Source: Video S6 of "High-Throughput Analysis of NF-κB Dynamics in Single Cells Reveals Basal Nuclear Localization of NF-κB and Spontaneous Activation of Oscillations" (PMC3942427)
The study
The authors film GFP-p65 knock-in mouse embryonic fibroblasts, which make the NF-κB subunit p65 fused to GFP at physiological levels, with 0 to 100 ng/ml TNF-α. Software segments and tracks each cell and measures its nuclear to total ratio (NT) of GFP-p65, from 0 (none nuclear) to 1 (all nuclear).

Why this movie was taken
It is the example of a single tracked cell given no TNF-α. Green is GFP-p65. Nuclei were also stained with Hoechst, but no Hoechst colour is evident in the two frames seen. Top: two green views, apparently a close-up (left) and a wider field (right), with axes apparently in pixels. Bottom: the NT plot. Confocal, 20× objective, open pinhole, optical slice about 10.7 µm, one image every 6 min. Frame numbers run from 000 to 110, about 11 h. The plot axis reads hours in the first frame and frame number in the last. No scale bar.

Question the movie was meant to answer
How is GFP-p65 distributed between nucleus and cytoplasm over time in a cell without added stimulus?

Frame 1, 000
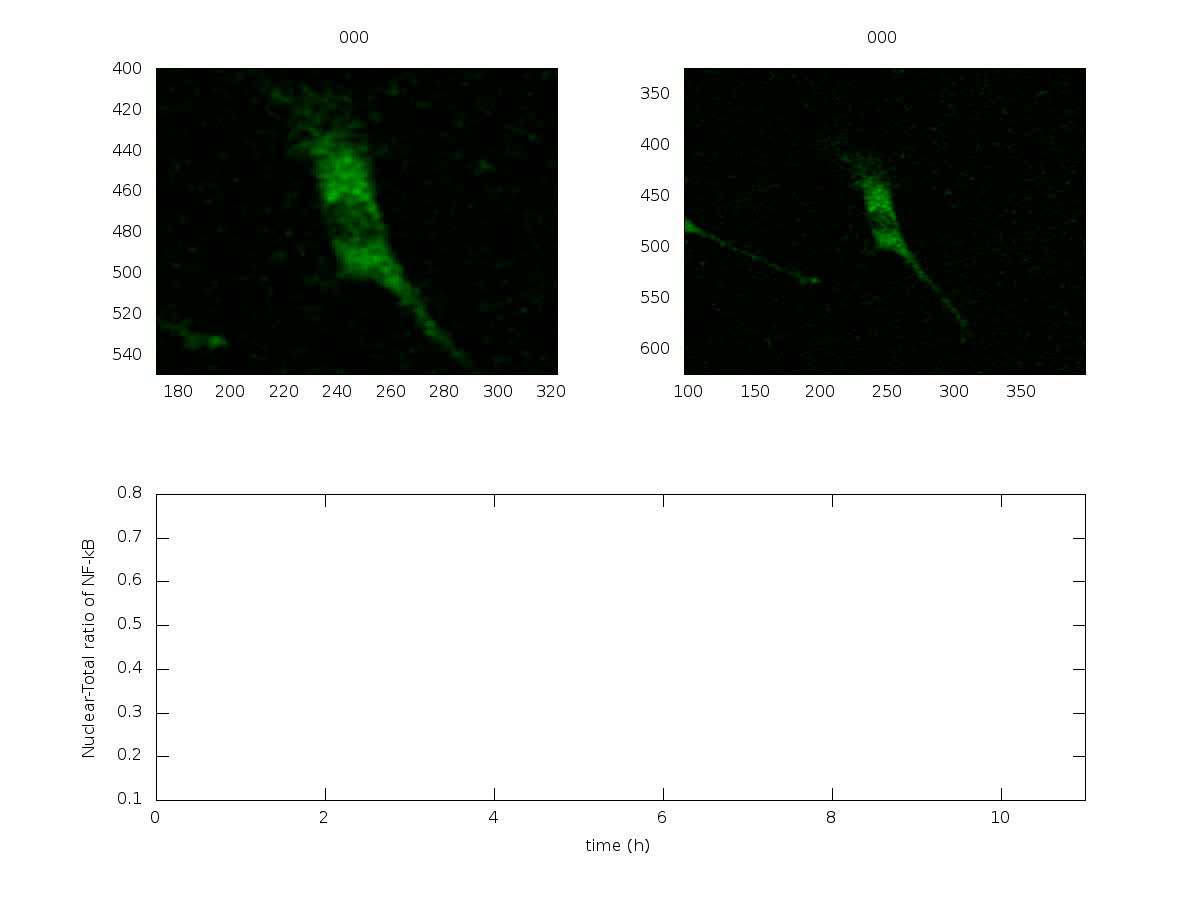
The fibroblast is at rest with respect to NF-κB, holding most of its p65 in the cytoplasm. GFP-p65 is brightest on either side of a dimmer oval in the middle of the cell body, which is probably the nucleus, although no Hoechst signal is visible to confirm it. The oval is not black: some p65 may be inside, but the thick optical slice also collects light from cytoplasm above and below, so the two cannot be separated by eye. The cell is spindle-shaped, with a long thin process at one end and a broader, fainter, probably flatter margin at the other; a neighbour's process lies nearby.

In resting cells generally, IκB proteins bind p65 dimers, mask their nuclear localization signals and help export them, so p65 shuttles but stays mainly cytoplasmic. TNF-α activates IKK, which marks IκBα for degradation; p65 then enters the nucleus and switches on genes including IκBα itself, whose product pulls p65 back out. That delayed negative feedback can produce oscillations.

This cell receives no TNF-α, so the recording tests whether retention holds for 11 h or whether p65 enters the nucleus spontaneously. The NT trace is still empty, so there is no baseline value yet.

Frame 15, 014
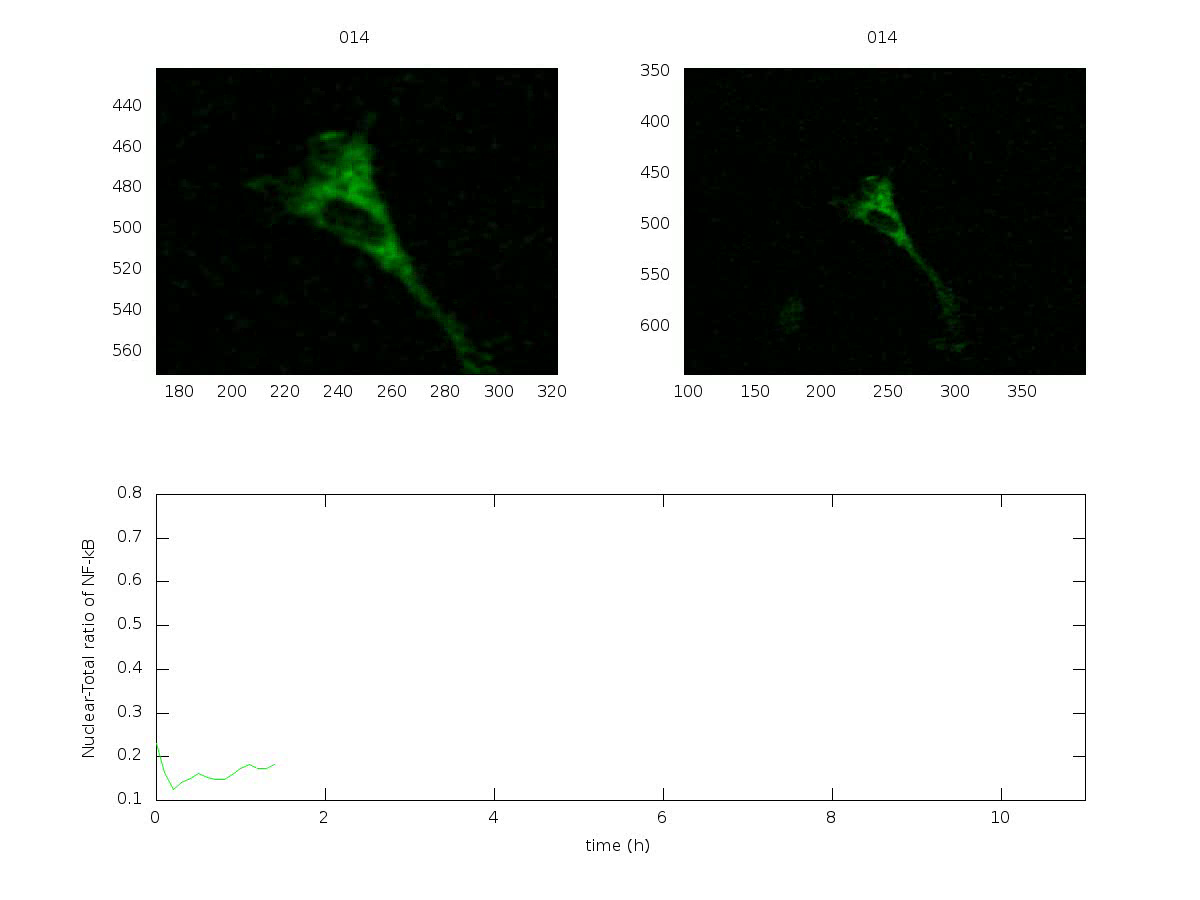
The fibroblast keeps p65 in the cytoplasm for this first 1.4 h while remodelling its shape. The dim oval persists, travels with the cell body and now has a sharp bright rim, which strengthens its reading as a nucleus largely lacking p65. NT falls from about 0.23 to 0.12 within 12 minutes, then drifts to about 0.18. The first drop could be real p65 export, or focus and segmentation settling; the later rise is small and, with the nucleus still dark, gives no sign of an activation pulse.

The cell first stretches into a long bipolar spindle, then between clocks 009 and 012 rapidly pulls in the end opposite its long process, briefly leaving a thin strand like a retraction fibre. The body becomes triangular with a new side protrusion, while the long process spreads at its tip. Actomyosin contraction after adhesion release probably drives this. Gathering cytoplasm around the nucleus could itself nudge NT upward, so shape changes need not mean NF-κB signalling.

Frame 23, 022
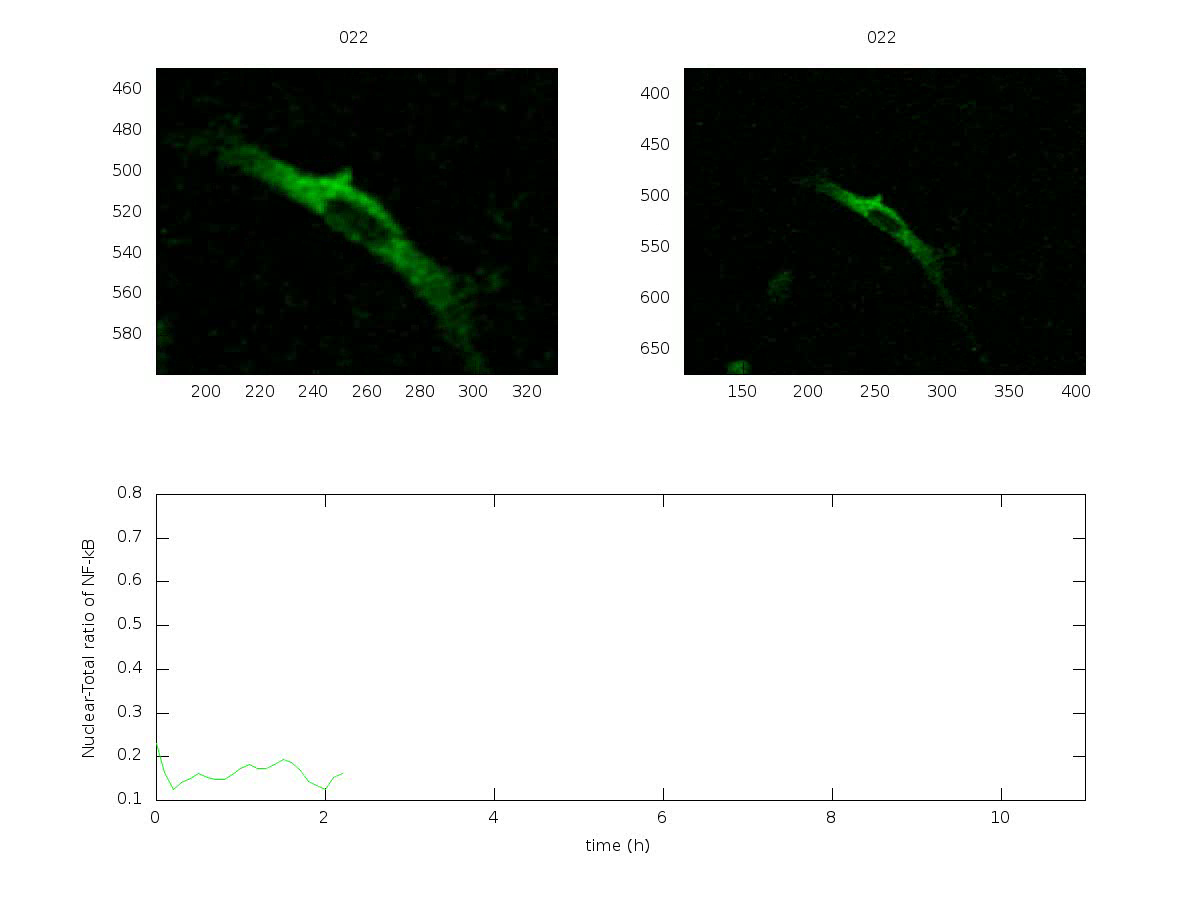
The fibroblast keeps p65 out of the nucleus while it repositions itself: the dark oval stays clear throughout. NT peaks near 0.19 at 1.5 h, dips to about 0.12 at 2.0 h and returns to about 0.16, all within its earlier range. Shuttling may contribute, but so may the changing cell thickness and outline, so this is not convincing oscillation.

The cell first spreads its broad end into a fan and thickens its long process, as the nucleus shifts toward that process. By clock 021 the fan has resolved into two narrow arms with a concave edge between them, as expected where the margin is pulled taut between two adhesions. One arm then collapses to a stub within 6 minutes, restoring a bipolar shape. Its anchor probably failed under actomyosin tension, and the slack cytoplasm now arches brightly along that side of the nucleus. NT had begun rising before this collapse, so the retraction cannot explain the whole rise.

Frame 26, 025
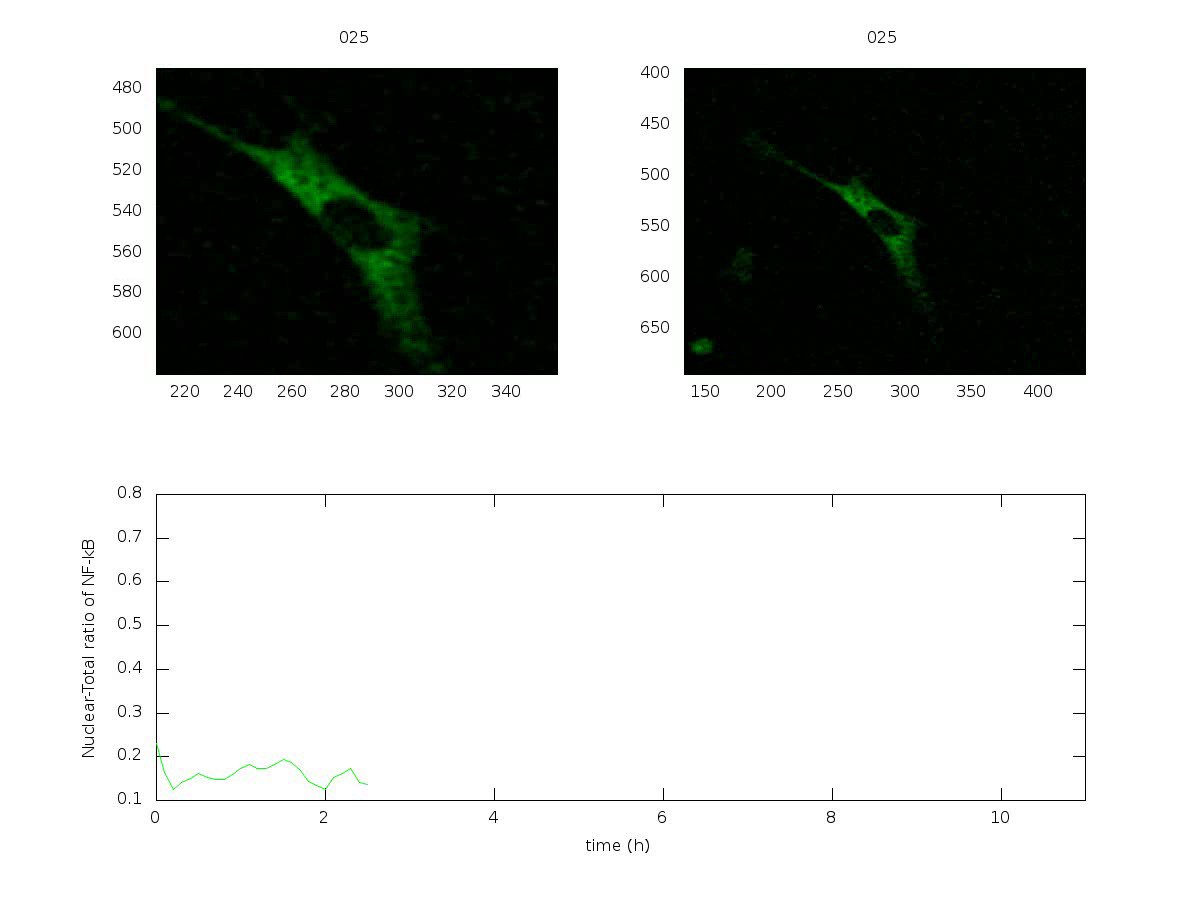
The fibroblast hauls its body toward its long process while keeping p65 out of the nucleus. Against a stationary neighbour, the nucleus advances roughly its own length in 18 minutes. The opposite arm, whose tip stays put, is drawn from a thick band into a thin strand, now a trailing tail still anchored to the substrate. Actomyosin contraction probably pulls the body and nucleus forward against adhesions in the long process. That process spreads a side protrusion, which becomes a sharp corner beside the nucleus as the body catches up, while its far tip gains no ground.

NT peaks near 0.17 at 2.3 h and falls to about 0.135 by 2.5 h, still within its earlier range. The fall coincides with the bright arch beside the nucleus fading as the body broadens. Less overlapping cytoplasmic light in the nuclear area could therefore explain it as well as p65 export could. The nucleus remains dark, so nothing suggests IκB release of p65, even during vigorous movement.

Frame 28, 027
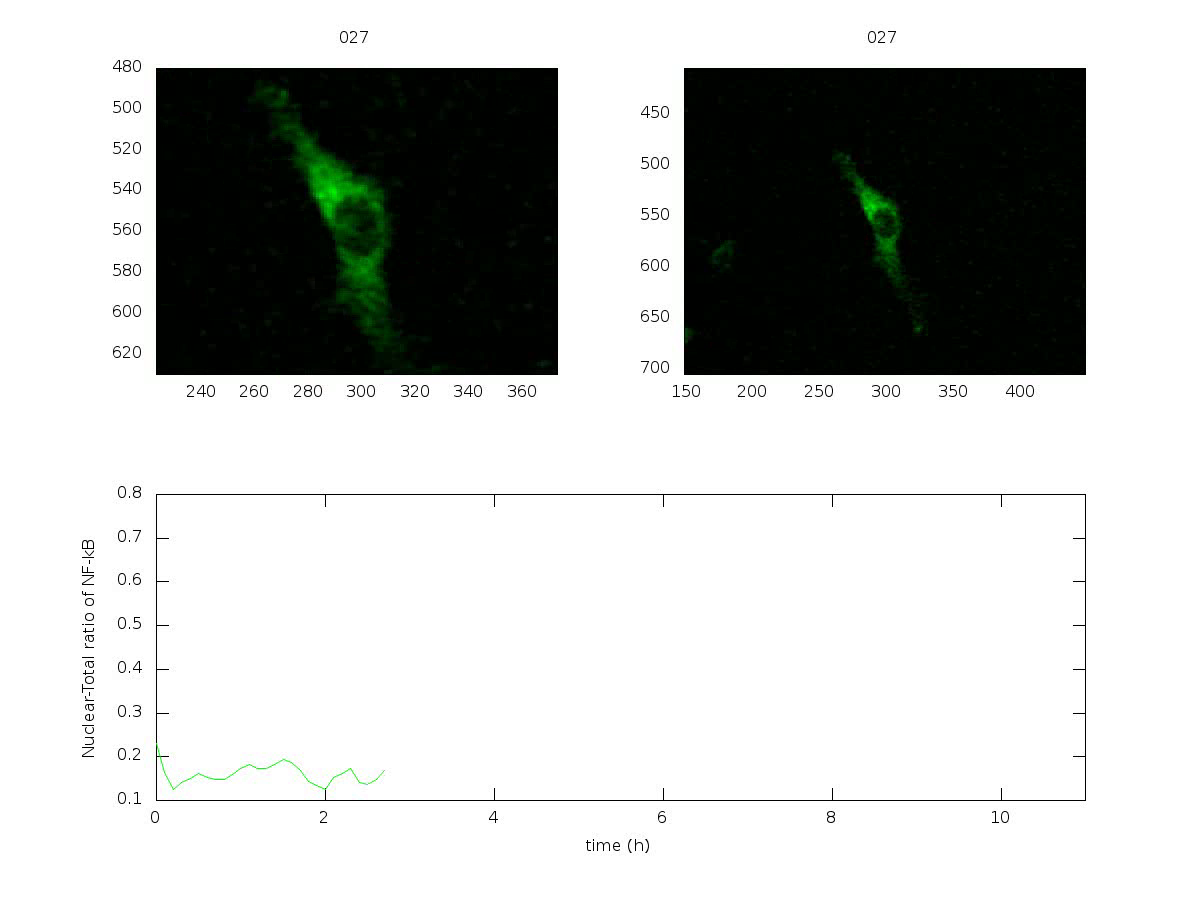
The fibroblast lets go of its trailing tail, completing the rear release that its forward haul had been loading. The thin strand is still stretched and anchored at clock 026. By 027 its tip has recoiled by more than three nuclear widths, leaving a short, thick stub, while the tip of the opposite long process holds its place. Stored elastic tension and actomyosin contraction probably drove the recoil once the rear adhesions failed. The body swings into line with the remaining process, its sharp side corner is drawn in, and the nucleus moves about half its width forward. The nucleus also changes from an elongated oval to a rounder shape, as expected when the pull along the cell relaxes.

The recoiled cytoplasm piles up brightly behind the nucleus, which stays dark with a bright rim. NT climbs from about 0.135 to 0.17, mostly across this recoil. A thicker cell adding out-of-focus cytoplasmic light could explain that, though slight p65 entry cannot be excluded. Even this abrupt mechanical change triggers no obvious NF-κB activation so far.

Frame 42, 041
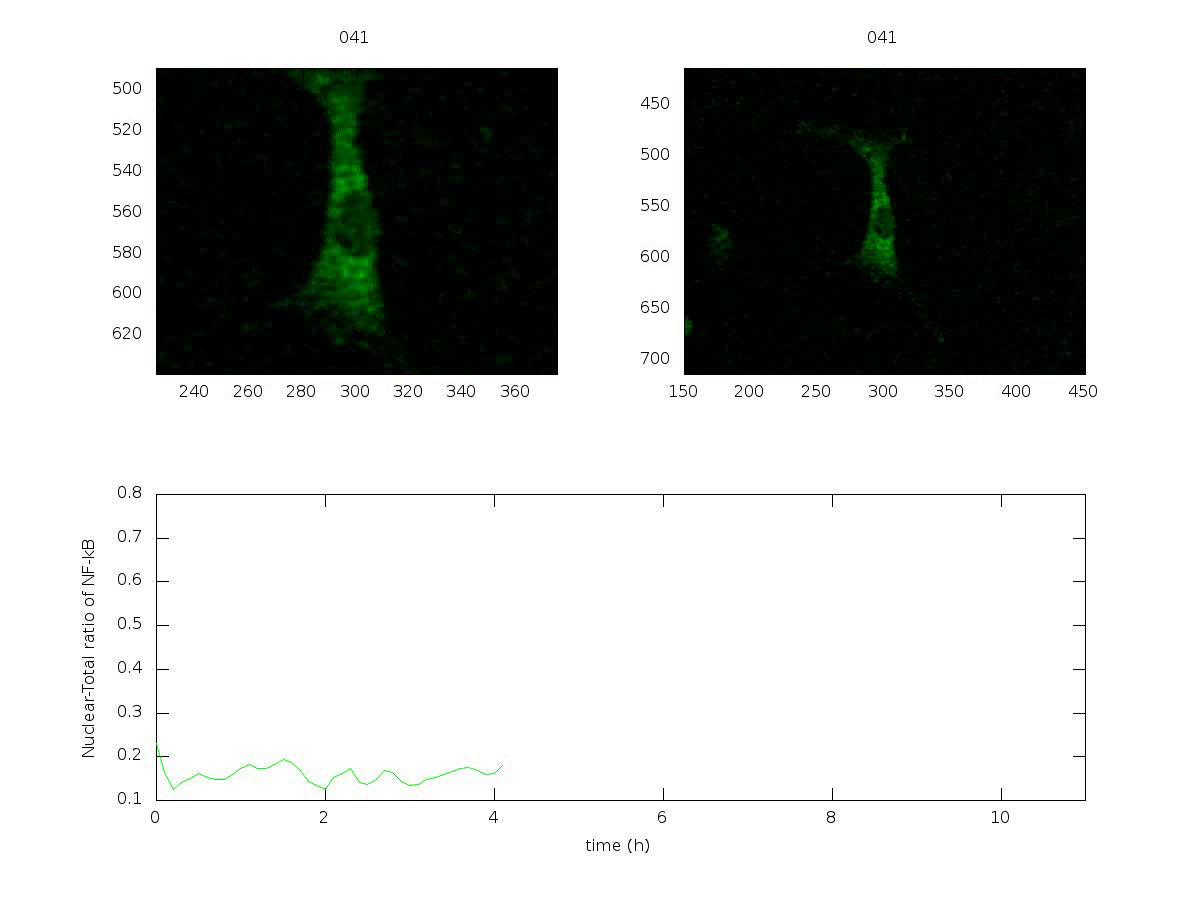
The fibroblast re-spreads from the rear it had just released, while p65 stays mainly cytoplasmic. Within about 12 minutes of the recoil, the bright pile of cytoplasm behind the nucleus disperses and the body flattens into a star. The stub then re-extends over the next hour and, by clock 041, ends in a two-armed, T-shaped margin. Meanwhile the opposite long process fills and empties of cytoplasm and ends as a thin strand. This looks like a possible polarity reversal, with Rac-driven actin growth probably rebuilding a leading edge at the old rear. The nucleus has barely moved against the neighbour, however, so migration has not yet followed. A side protrusion beside the nucleus also extends and is withdrawn.

NT falls to about 0.135 as the body flattens, supporting the thickness explanation for the previous rise. It reaches about 0.175 when the cell narrows, dips as it broadens, and returns to about 0.18 as it narrows again. The nucleus is less distinct at 041, so slight p65 entry remains possible, but there is no activation pulse.

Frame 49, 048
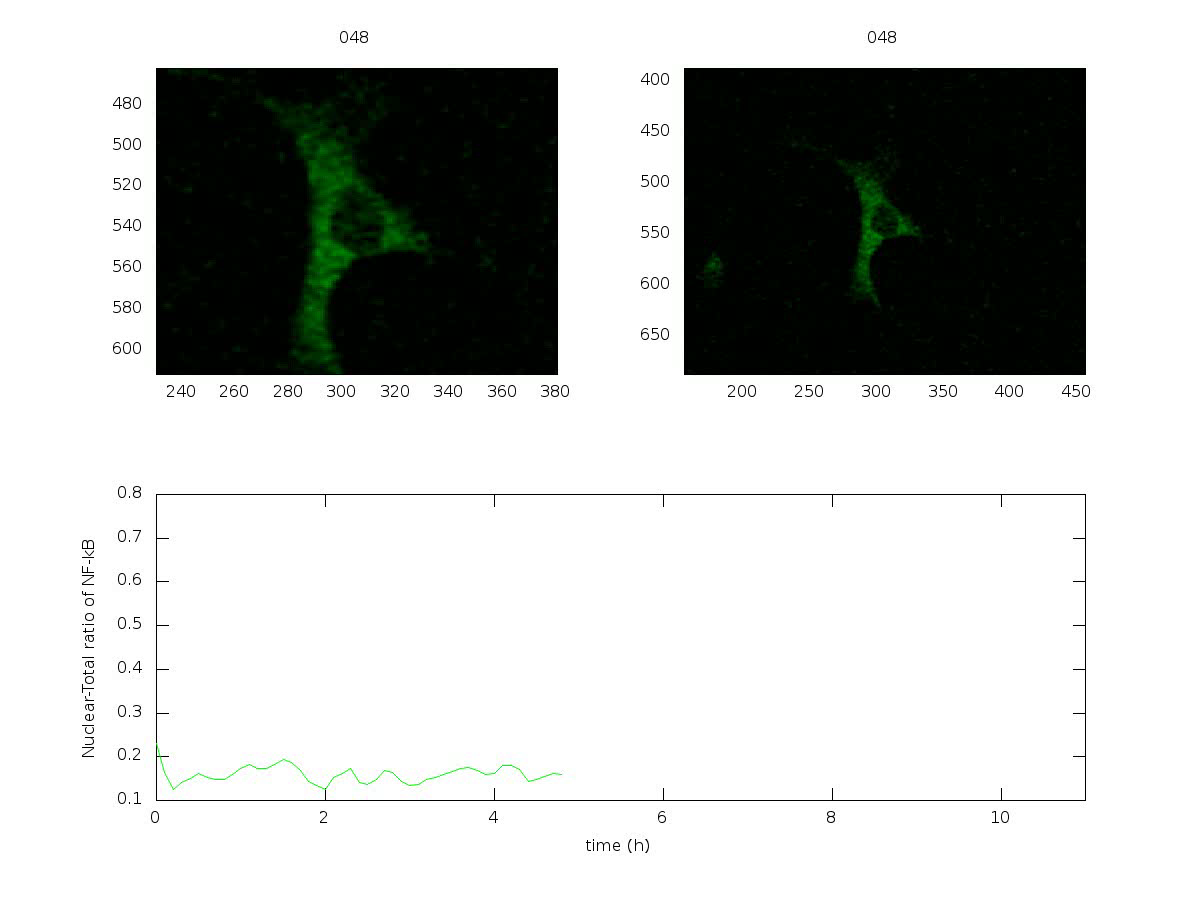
The fibroblast now moves its nucleus toward the newly rebuilt end, which supports the polarity reversal suggested earlier, while p65 stays mainly cytoplasmic. Against the stationary neighbour, the nucleus shifts by nearly its own length, although the re-spread margin gains little ground. The former leading arm narrows and its thin strand is lost from view, so the nucleus is probably being pulled forward within a still-anchored cell.

From clock 043 the nucleus rounds up and bulges from the side of the spindle. A thin spike appears beside it at 044 and fills with cytoplasm to become a pointed third arm. The edge between this arm and the old process then becomes deeply concave, as expected under actomyosin tension between adhesions.

NT falls from about 0.18 to 0.145 as the nucleus rounds and clears, then recovers to about 0.16. Reduced overlap with cytoplasm could explain the fall, as could slight p65 export; neither suggests NF-κB activation.

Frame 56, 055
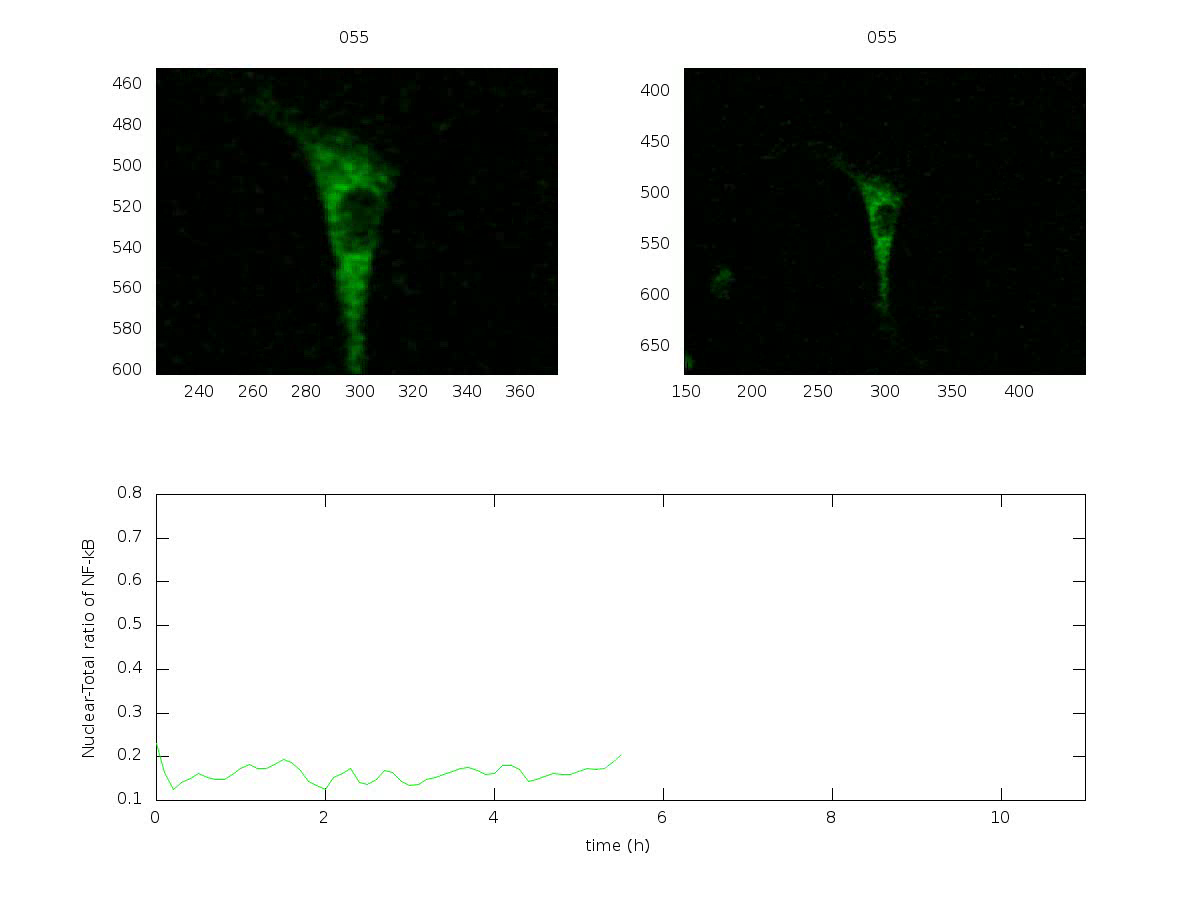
The fibroblast drops its third arm and realigns along its main axis, still moving toward the rebuilt end, while p65 stays mainly cytoplasmic. The side arm persists through clock 054, then collapses within 6 minutes as its adhesion probably fails under actomyosin tension. Across that step the nucleus leaves its side bulge, elongates along the cell and advances roughly a third of its length against the neighbour. The old process narrows from a thick band to a taper. From about 050 a faint strand is again visible beyond its end, so the strand noted as lost may only have been too dim to see. The cell now has a wedge-shaped front and a stretched tail, which further supports the polarity reversal.

NT holds near 0.16 to 0.17, then climbs to about 0.205 over the last 12 minutes, its highest value since the first frame. The climb starts before the arm collapses, so collapse cannot explain all of it. Slight p65 entry is possible, but so are thicker cytoplasm over the nucleus and faint processes missing from the total. The nucleus remains dark, unlike a full activation pulse.

